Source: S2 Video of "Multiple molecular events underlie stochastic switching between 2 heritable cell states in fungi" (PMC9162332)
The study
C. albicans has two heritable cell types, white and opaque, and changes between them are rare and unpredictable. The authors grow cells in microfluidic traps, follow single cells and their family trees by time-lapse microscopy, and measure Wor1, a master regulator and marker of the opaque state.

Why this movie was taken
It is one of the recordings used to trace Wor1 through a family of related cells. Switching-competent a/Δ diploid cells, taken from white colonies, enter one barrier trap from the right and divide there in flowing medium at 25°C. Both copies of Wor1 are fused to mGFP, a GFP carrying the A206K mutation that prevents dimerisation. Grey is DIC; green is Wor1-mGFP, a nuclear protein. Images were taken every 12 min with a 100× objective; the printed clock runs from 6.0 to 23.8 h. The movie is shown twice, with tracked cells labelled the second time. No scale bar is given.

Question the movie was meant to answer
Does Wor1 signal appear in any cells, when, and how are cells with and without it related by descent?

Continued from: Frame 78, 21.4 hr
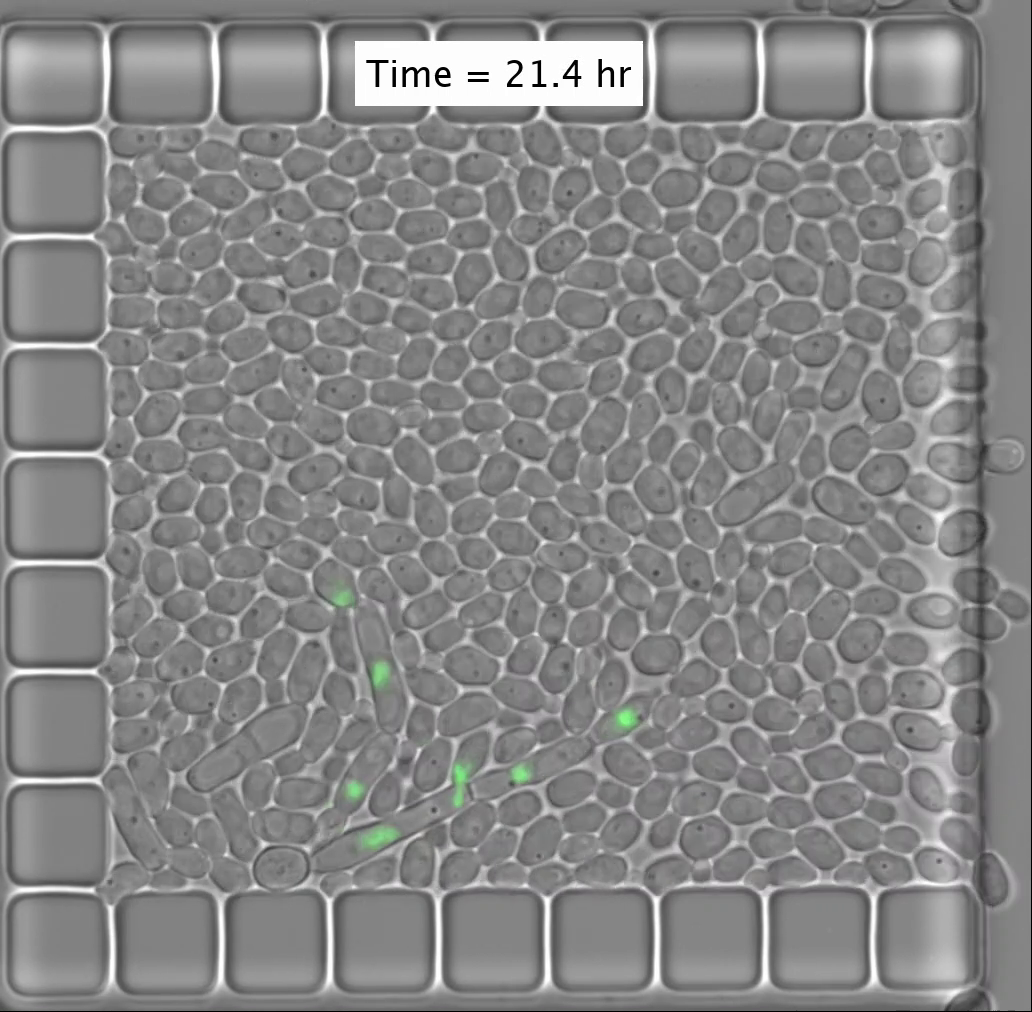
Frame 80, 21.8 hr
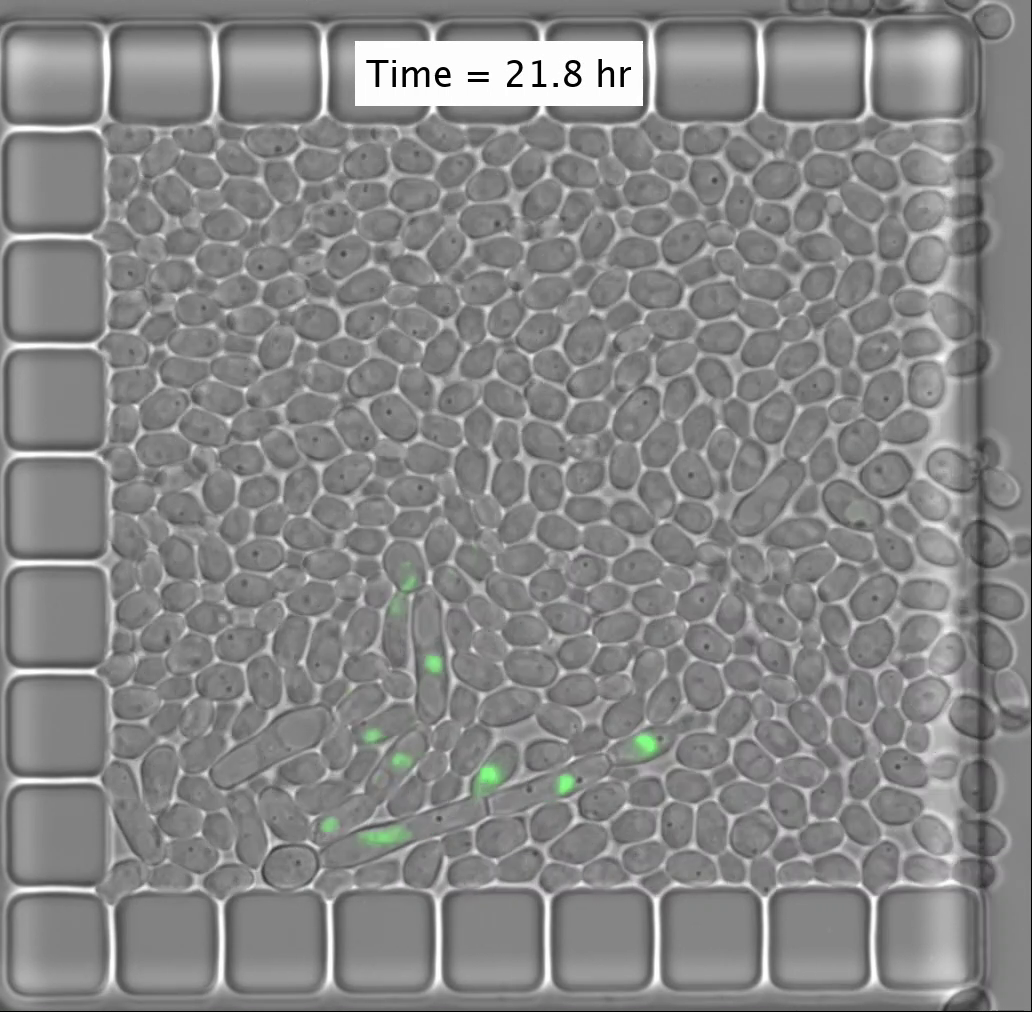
The Wor1-positive family is now spreading largely by nuclear division. In the cell beside the older cell's base (2.3.1), the nucleus stretches along the cell at 21.6 h, and by 21.8 h two separate spots lie at opposite ends, the new one in its bud. A further spot appears at 21.6 h beside the lower end of the elongated cell 2.3, in its second positive bud (2.3.2). As it appears, the spot in 2.3 falls by about two fifths, and mother and bud together hold what 2.3 held alone 12 min earlier, so existing Wor1 was shared out by division. These near-synchronous divisions run in a mother and her daughter. The rounder cell's signal reaches by 21.8 h into the slender cell below it, which is its new bud (2.4).

In the older cell, the distal signal now lies in the lateral bud and no distal spot remains in the mother, while the amount of signal never fell during the crossing. This nucleus therefore migrated through the neck whole, and its sister, the basal nucleus, is left as the older cell's only one. That basal nucleus stays elongated and unsplit, and the waisted sister 2.2 stays dark.

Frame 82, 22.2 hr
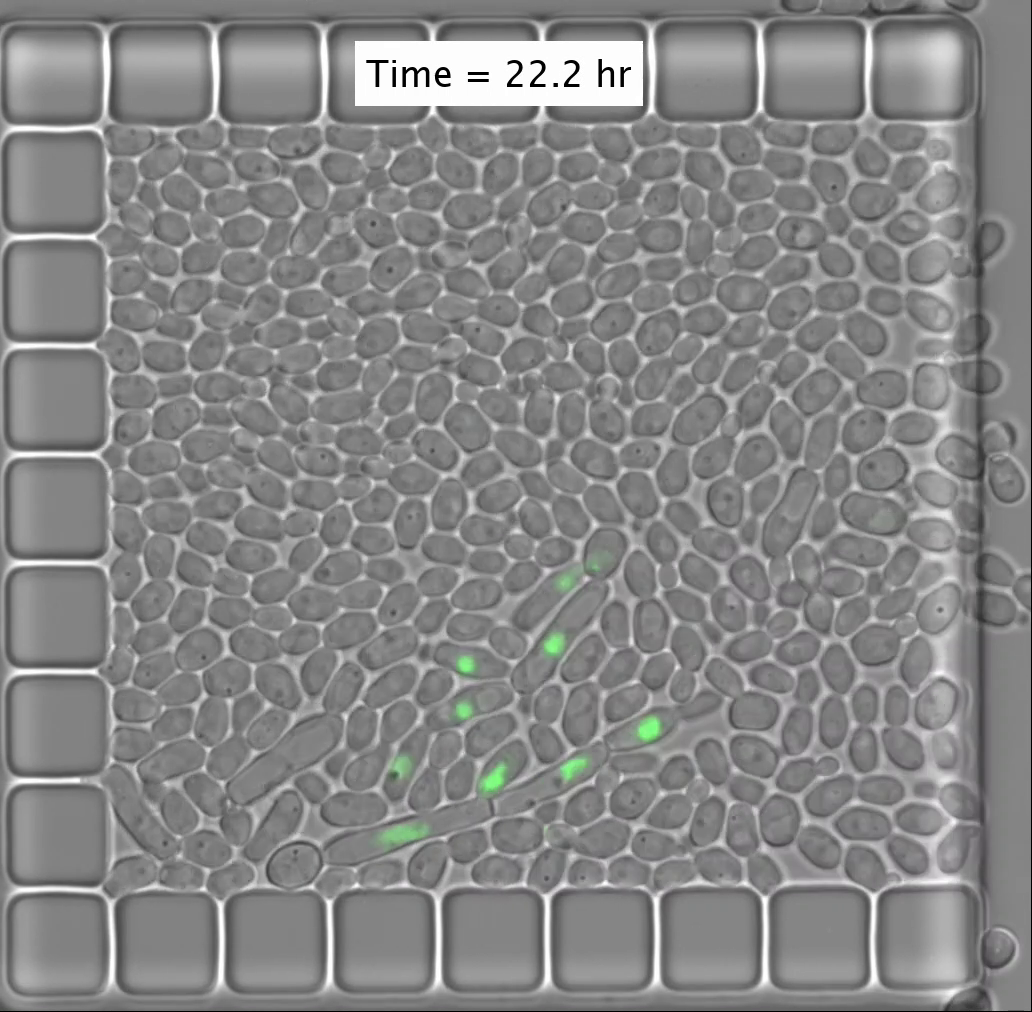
The Wor1-positive cells are completing divisions and budding again, so Wor1 is persisting into newly formed cells. The rounder cell's signal shifts across the neck: by 22.2 h the slender bud holds the brighter spot and the rounder cell only a faint remnant. This supports a bud, but leaves unclear whether its nucleus divided or largely migrated.

The two products of the cell beside the older cell's base now lie in separate, slightly offset bodies, consistent with completed cell division. The spot that appeared at 21.6 h has brightened in a tapered cell whose narrow end touches the elongated cell, strengthening that cell as its mother.

The distal bud of the older chain sends out a slender bud of its own, still without signal, as expected before nuclear entry. The older cell's basal nucleus remains stretched and unsplit, and the waisted neighbour stays dark. A large cell near the open side has very faint, diffuse signal, also present at 21.8 h; early Wor1 or autofluorescence could explain it.

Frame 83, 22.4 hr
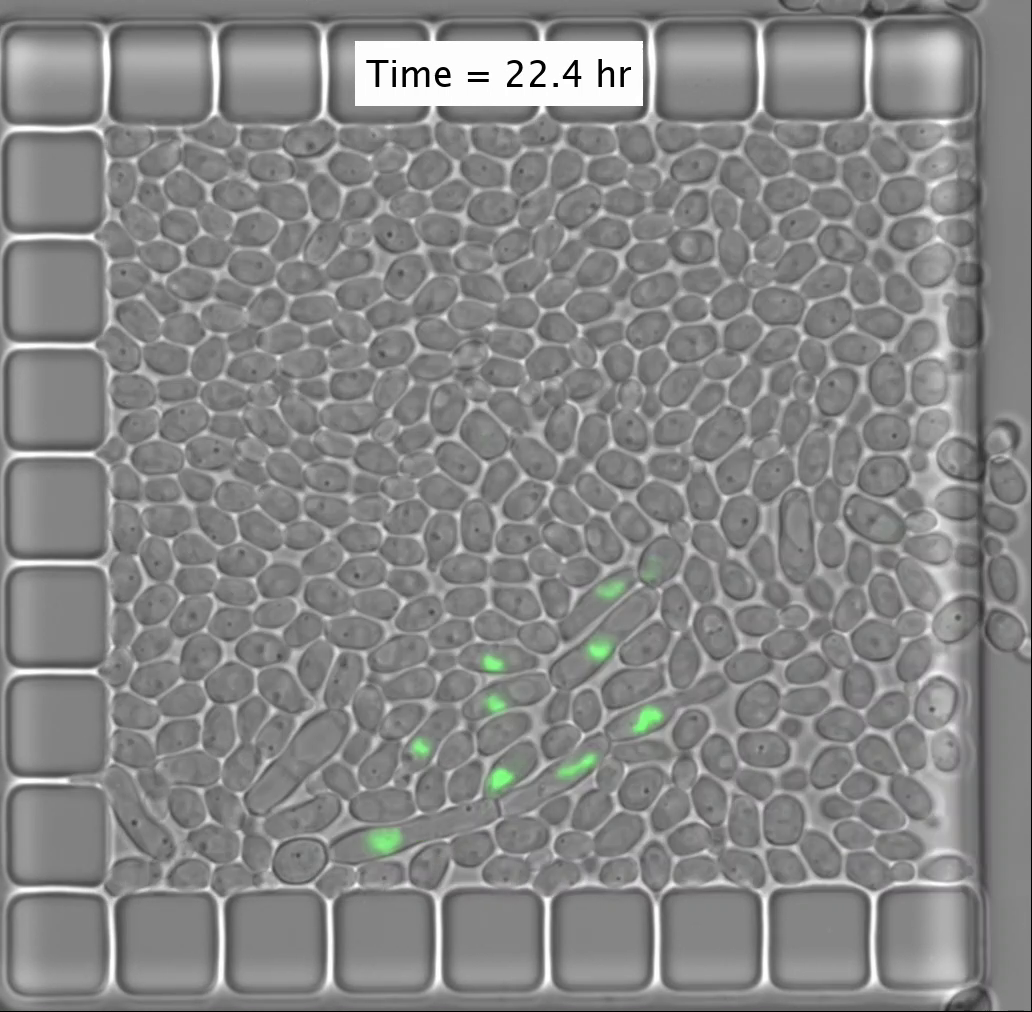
The Wor1-positive cells hold their signal through another 12 min, with nine clear nuclei and no new cell clearly positive. The older cell's basal nucleus, stretched since 21.4 h, is now one broad, compact body nearer the base. This weakens the suggestion of early division and favours a temporary change in shape or position, perhaps as the nucleus moved or was squeezed by organelles.

Farther along the chain, the outgrowth's nucleus has drawn out into a rod and the distal bud's has become uneven. Either could be preparing to divide, but neither has split, and the slender new buds remain dark. The nucleus in the newest daughter of the cell beside the older cell's base (2.3.1.1) is more compact. The rounder cell keeps only a faint trace, about a fifth of the signal it shares with its bud 2.4, and it has dimmed as the bud brightened. That fits a nucleus that has moved whole into the bud better than an uneven sharing of Wor1, although an out-of-focus nucleus could contribute.

Crowded growth still carries the group toward the open side. The waisted sister 2.2 stays dark, so Wor1 remains confined to particular cells in this shared environment.

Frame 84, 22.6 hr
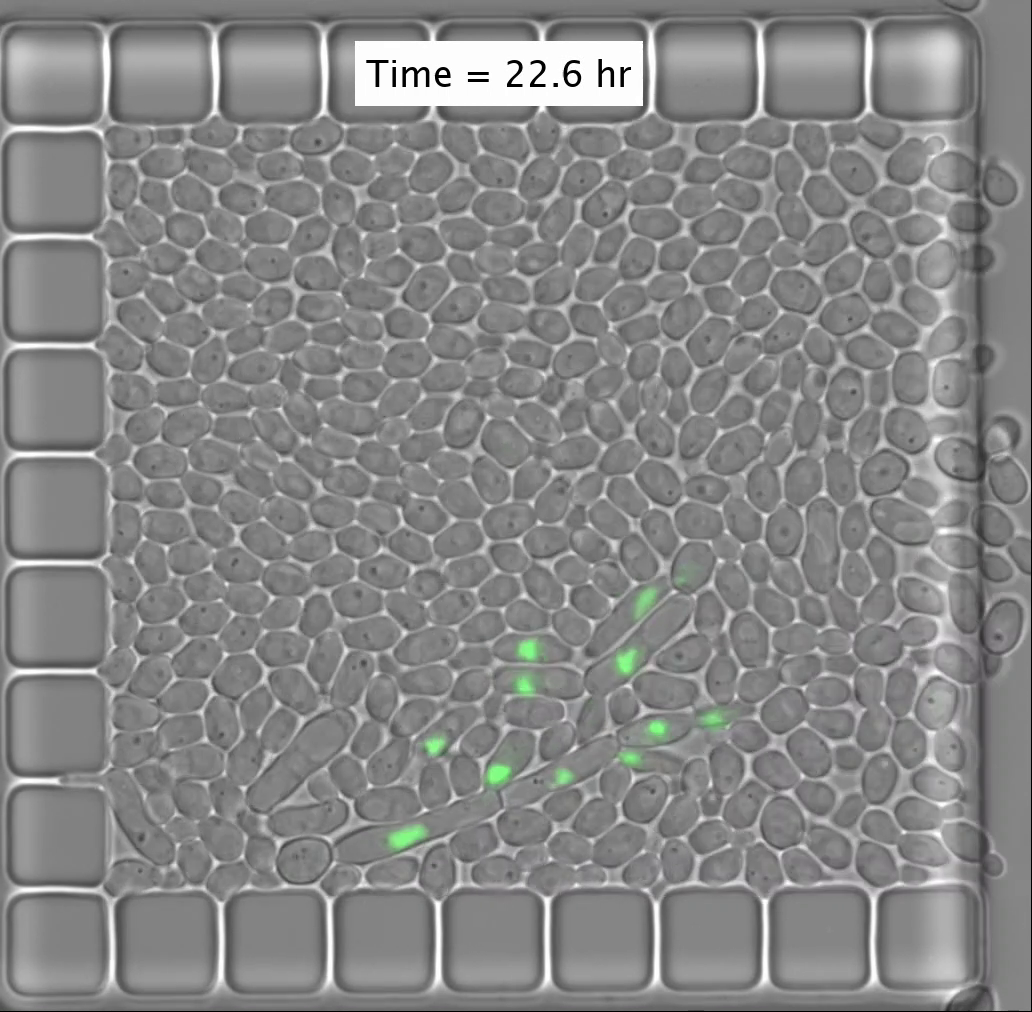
Two Wor1-positive nuclei have just divided, carrying the regulator into two new buds and raising the clear nuclei from nine to eleven. The outgrowth's rod-shaped nucleus is replaced by a small spot within that cell and another at the near end of a slender lateral bud that was dark at 22.4 h. The distal bud's uneven nucleus likewise gives one compact spot in place and one in its own slender, previously dark bud. A spot left on each side of the neck shows division rather than migration, confirming that both nuclei were preparing to divide.

These two nuclei separated from each other near 20.6 h, so they have divided together again after about 2 h, somewhat longer than the 1.6 h white budding wave. Each product is smaller, and each pair of products together holds within about a tenth of its parent's signal, as expected when existing Wor1 is shared between daughters; whether synthesis restores it remains to be seen.

The older cell's basal nucleus has lengthened again and moved away from the base, unsplit. The waisted sister 2.2 stays dark.

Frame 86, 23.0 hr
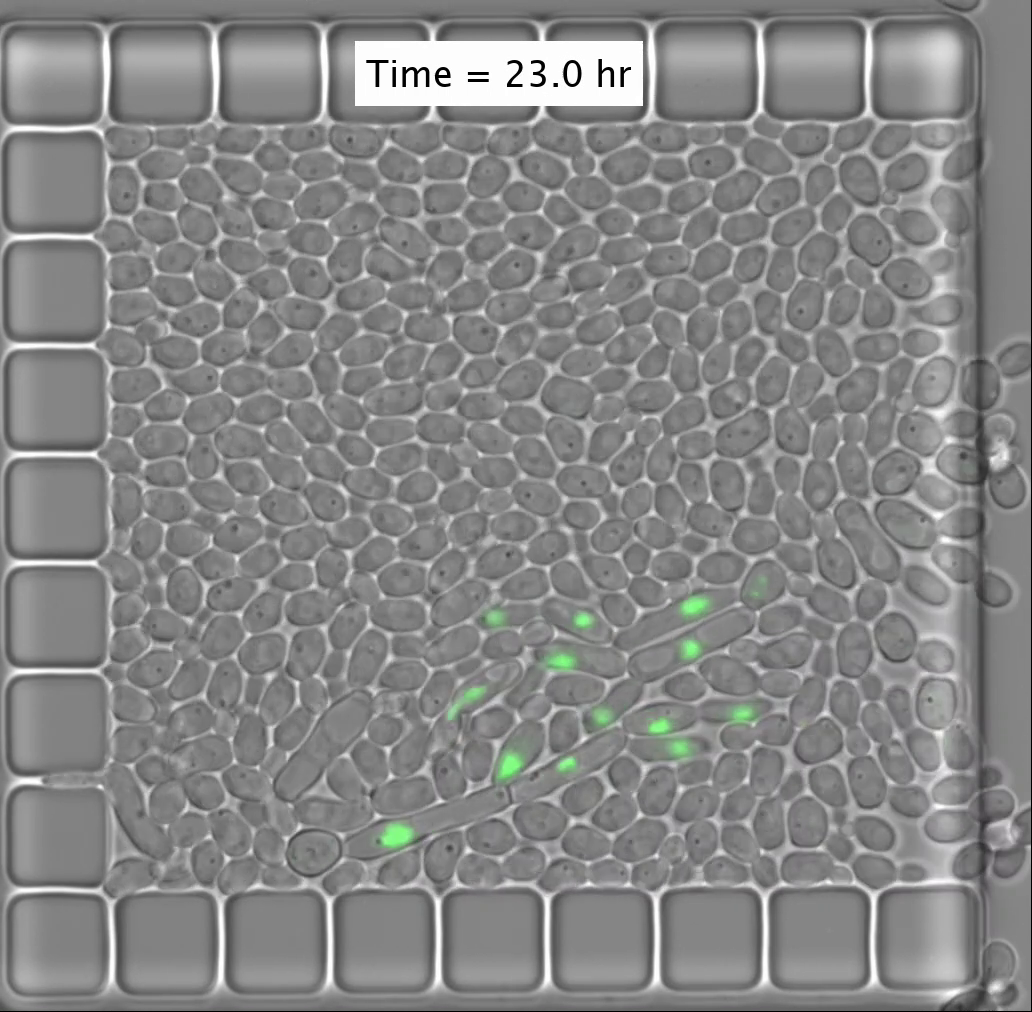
Wor1 is still spreading by nuclear division: two more nuclei have divided, raising clear nuclei from eleven to thirteen. In the upper of two cells lying side by side near the chain (2.3.2), the single spot becomes two dimmer ones at 22.8 h, and they move apart until one lies in a bud at the cell's free end by 23.0 h. Its mother, the lower of the two parallel long cells (2.3), delivers a spot into a slender bud that was almost dark at 22.6 h, while keeping its own. The initial dimming fits sharing of existing Wor1.

Between this cell and the older chain's lateral bud, another positive nucleus (in 2.3.1.1) is drawn out lengthwise, probably in division, but not yet split.

Nuclei delivered to the outgrowth's and distal bud's daughters have moved deeper inside and stay bright, supporting completed inheritance. The older cell's basal nucleus is compact again and unsplit; the rounder cell keeps only faint specks. The waisted sister 2.2 and its own buds remain dark, so all clear new signals arise through inheritance rather than fresh activation.

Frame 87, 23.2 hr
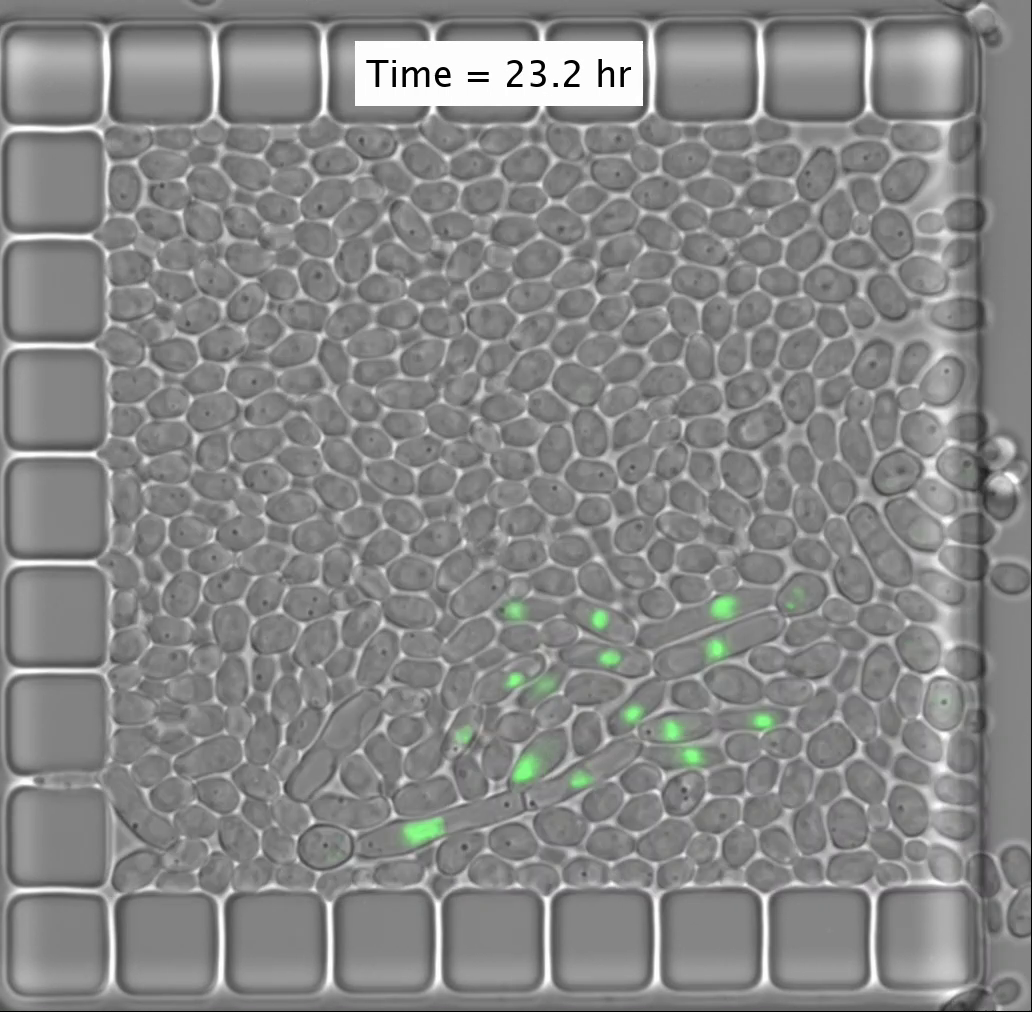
Wor1 passes through two more nuclear divisions, taking clear nuclei from thirteen to fifteen. The nucleus drawn out lengthwise at 23.0 h is now split: a compact spot remains in the upper cell (2.3.1.1), and a dimmer one lies in the small tapered body below. The long-axis stretch was therefore mitosis, as suspected. Its mother (2.3.1), the side-by-side partner of the cell that divided by 22.8 h, also divides. Its nucleus, pressed toward one end at 23.0 h, is back near mid-cell, with a fainter spot in a slender bud at that end. The buds' dimness could reflect unequal sharing or nuclei slightly out of focus.

The divisions since 22.8 h all fall within one branch, cell 2.3 and its daughters and granddaughter, while those at 22.6 h were in the outgrowth and its daughter. Close relatives are thus cycling loosely together, as the white family did. The older cell's basal nucleus elongates again, unsplit. The rounder cell still shows only scattered specks; similar faint specks in its daughter 2.1, the round cell at the older cell's base, suggest these may be autofluorescence rather than a nucleus. The waisted sister 2.2 stays dark.

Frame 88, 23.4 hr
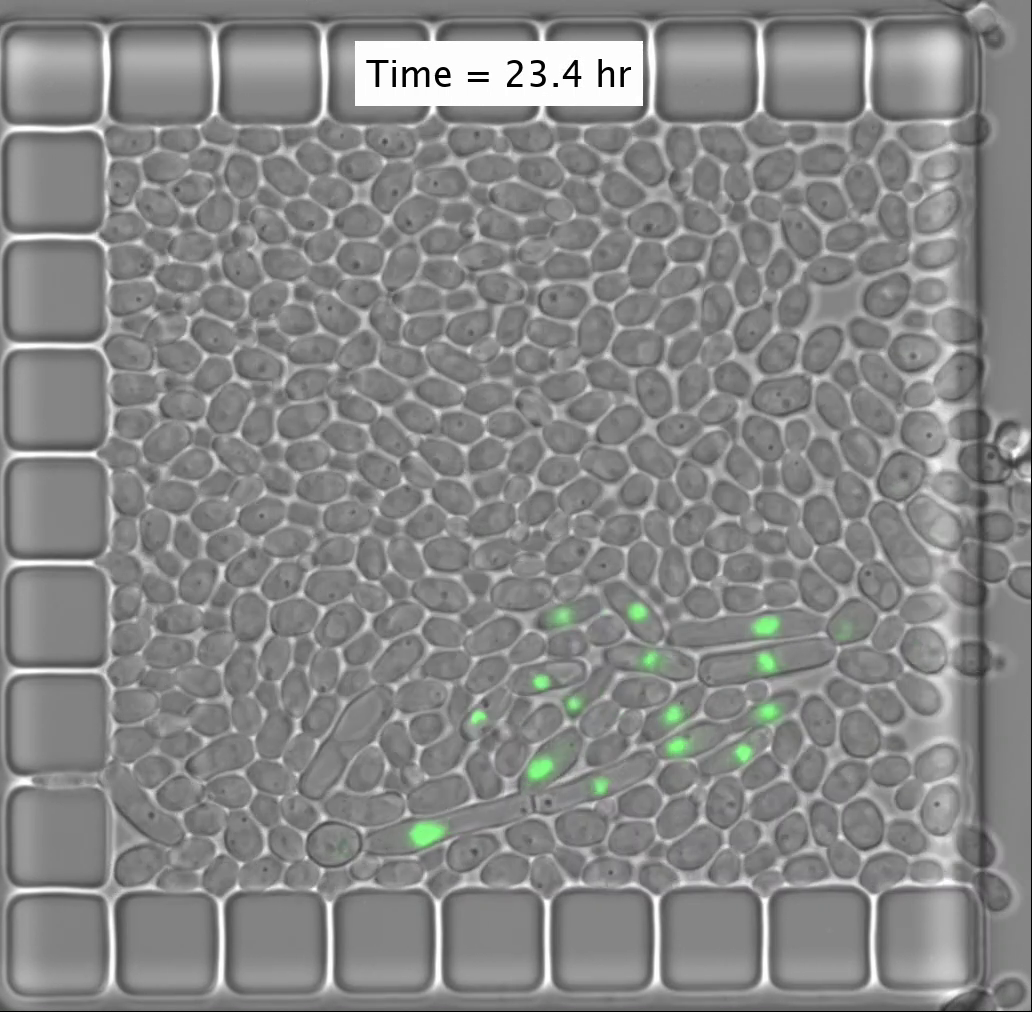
The recently divided Wor1-positive cells are settling into separate daughters, with no further nuclear division; fifteen clear nuclei persist. The slender tapered body whose signal was dim at 23.2 h (2.3.1.1.1) now has a compact, brighter nucleus near one end. This favours an out-of-focus or just-divided nucleus over lasting unequal inheritance. The newest bud, beside the side-by-side pair, still holds a dimmer nucleus than its mother.

The outgrowth's daughter has slid clear of its mother's tip, with a dark cell now at the gap, showing that these cells have separated. Other mother-daughter pairs pivot at their junctions but still touch, so their separation is unclear. Crowded growth probably supplies the force, and as it shuffles cells apart, position becomes a poorer guide to descent.

The older cell's basal nucleus rounds up again, unsplit, and is now the largest Wor1 store of any nucleus, as expected if synthesis continues without division to share it. The waisted sister 2.2 stays dark, so Wor1 remains confined to the same cells.

